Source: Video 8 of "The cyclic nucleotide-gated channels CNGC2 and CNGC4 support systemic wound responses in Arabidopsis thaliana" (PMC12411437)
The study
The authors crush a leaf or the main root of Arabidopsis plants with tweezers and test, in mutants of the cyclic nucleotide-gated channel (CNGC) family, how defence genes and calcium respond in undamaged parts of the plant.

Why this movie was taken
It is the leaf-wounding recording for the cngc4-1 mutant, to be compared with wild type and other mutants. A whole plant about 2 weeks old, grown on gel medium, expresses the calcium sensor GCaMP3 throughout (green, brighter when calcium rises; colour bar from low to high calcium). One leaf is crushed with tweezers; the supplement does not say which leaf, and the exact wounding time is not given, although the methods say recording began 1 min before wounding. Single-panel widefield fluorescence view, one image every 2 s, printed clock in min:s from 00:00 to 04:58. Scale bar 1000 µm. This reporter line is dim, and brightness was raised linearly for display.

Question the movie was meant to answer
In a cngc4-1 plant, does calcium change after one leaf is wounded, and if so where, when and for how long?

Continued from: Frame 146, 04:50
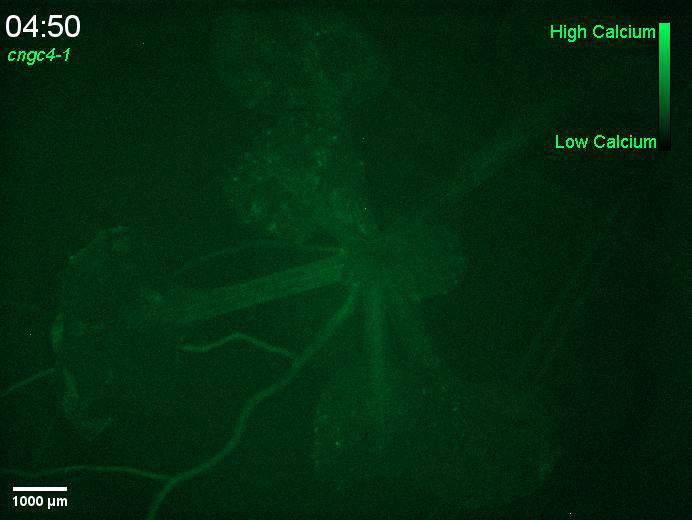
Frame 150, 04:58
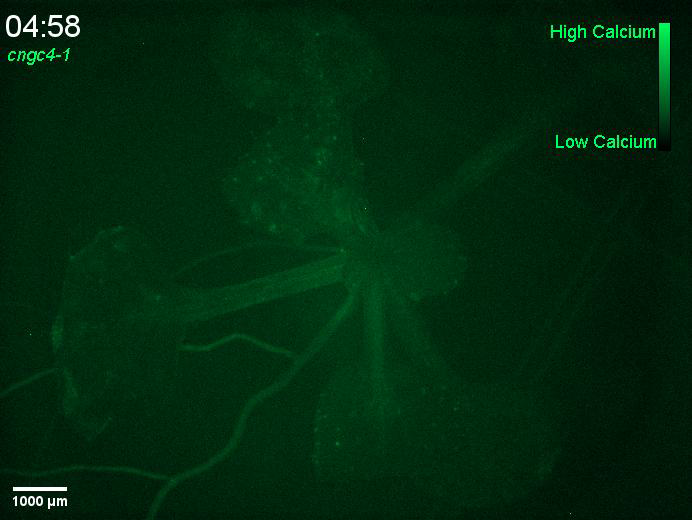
The rosette ends the recording with its vein networks close to rest, and with no new vein signal and no further organ recruited in these last 8 s. In the first leaf, the GCaMP3 patches stay where they were, neither spreading, joining nor clearly fading. This persistence argues against brief single-cell calcium spikes, but it fits either a slow, local rise in small cell groups or tissue that has come into focus, so the second phase remains unproven. The wounded petiole still holds its signal toward the hub, and so do the second leaf's petiole and midvein. The late-responding lateral root is nearly back to its earlier level, and the main root remains steady.

Over the whole movie, this cngc4-1 plant produced a vein-linked calcium response that probably began in the wounded petiole, reached distant leaves about 30–60 s after the probable crush and largely cleared from their blades within two to three minutes, while petioles stayed raised. The main root gave no clear response, but one lateral root brightened late. Normal CNGC4 is therefore not strictly required for leaf-to-leaf signalling, but whether it tunes speed, strength or duration needs quantified comparison with wild type across several plants.

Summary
In wild type, other work shows that crushing a leaf releases glutamate and disturbs xylem pressure, and that GLR channels help carry calcium signals through veins to other leaves. This cngc4-1 plant rested until about 01:00. The leaf beside the main root was then handled and probably crushed by 01:06, and lay crumpled by 01:08. GCaMP3 rose along its petiole, most convincingly by 01:28, although refocusing confounds the start, and spread across the petiole's width to a maximum at about 02:24–02:40. An unwounded leaf across the hub followed, from midvein and base (01:30–01:34) to the other laterals (01:38–01:46) and far margin (about 02:00). A second leaf began almost as early, in its petiole (about 01:32–01:36) and midvein (by 01:44), but rose more slowly. A third organ responded from about 01:54 and a fourth, weakly, from about 02:05; their few closed vein loops and opposite positions suggest that these are the cotyledons. The tissue between veins stayed dim during the vein wave. Calcium cleared from the blades in roughly the order of arrival: the first leaf's veins were near rest by 03:02, the third organ's by about 04:10. Pumps and exchangers probably did this. Petioles, including an unwounded one, stayed bright. The main root showed no clear response, but one lateral root brightened from about 02:20–02:40, peaked at 03:28–03:40 and then faded.

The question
Yes: calcium rises after leaf wounding in this cngc4-1 plant. The rise is vein-linked and reaches four unwounded organs (the fourth weakly) about 30–60 s after the probable crush. It stays above half its maximum for about 35 s in the first leaf and 65–95 s in the others. The movie answers clearly whether and where: compare 00:00 (rest) with 01:46 (first leaf's vein network), 02:36–02:44 (third organ) and 03:40 (recovery). Timing is only partly answered, because the tweezers, lifting and refocusing (01:00–01:12, including 01:04) hide the crush and the local onset. Normal CNGC4 is thus not strictly required for leaf-to-leaf signalling. In the paper's wild-type leaf-wounding recording, the first distant organs also respond about 30 s after the crush, and duration at half-maximum differs there between two organs of one plant (about 30 s and over 130 s). One plant per genotype therefore cannot show whether speed, strength or duration is altered.

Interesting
First, organs respond in sequence, true leaves before the probable cotyledons, while the small blade at the hub shows no clear rise. Vascular connections or organ age may gate the cue. The order is well supported, the cause a guess. Mapping leaf number and vein connections, then wounding different leaves, would test it.

Second, one lateral root near the crushed leaf gains about 70% in signal more than two minutes after the crush, strongest at its base, while the main root beside it stays flat. Confidence is moderate that calcium rose, because the total signal grew rather than just sharpening, and low for the cause: leakage from the crushed blade onto the gel, a slow signal through the root, or the earlier disturbance. Crushing a leaf held away from the roots would test leakage.

Third, scattered patches strengthen in the first leaf from about 03:40, after its veins have faded, and persist to 04:58. They could be a slow secondary calcium rise in small cell groups or around trichome bases. Late patches also appear in a responding leaf of the wild-type recording, so they are probably not specific to this mutant. Confidence is low, because focus may have changed. Longer confocal recording with a ratiometric sensor, plus a trichomeless mutant, would separate these.

Fourth, petioles keep their signal long after the blade veins fade. The wounded petiole declines slowly, and the second leaf's petiole is still as bright at the end as at its blade's peak. Wild-type petioles, wounded and unwounded, also stay raised, so lingering damage cues in the wounded leaf cannot be the whole explanation; slower clearance in petiole tissue is a guess. Confidence is moderate for the persistence and low for the cause, since slow settling may contribute. Cutting the blade off after the crush, or measuring apoplastic glutamate with a sensor, would test it.

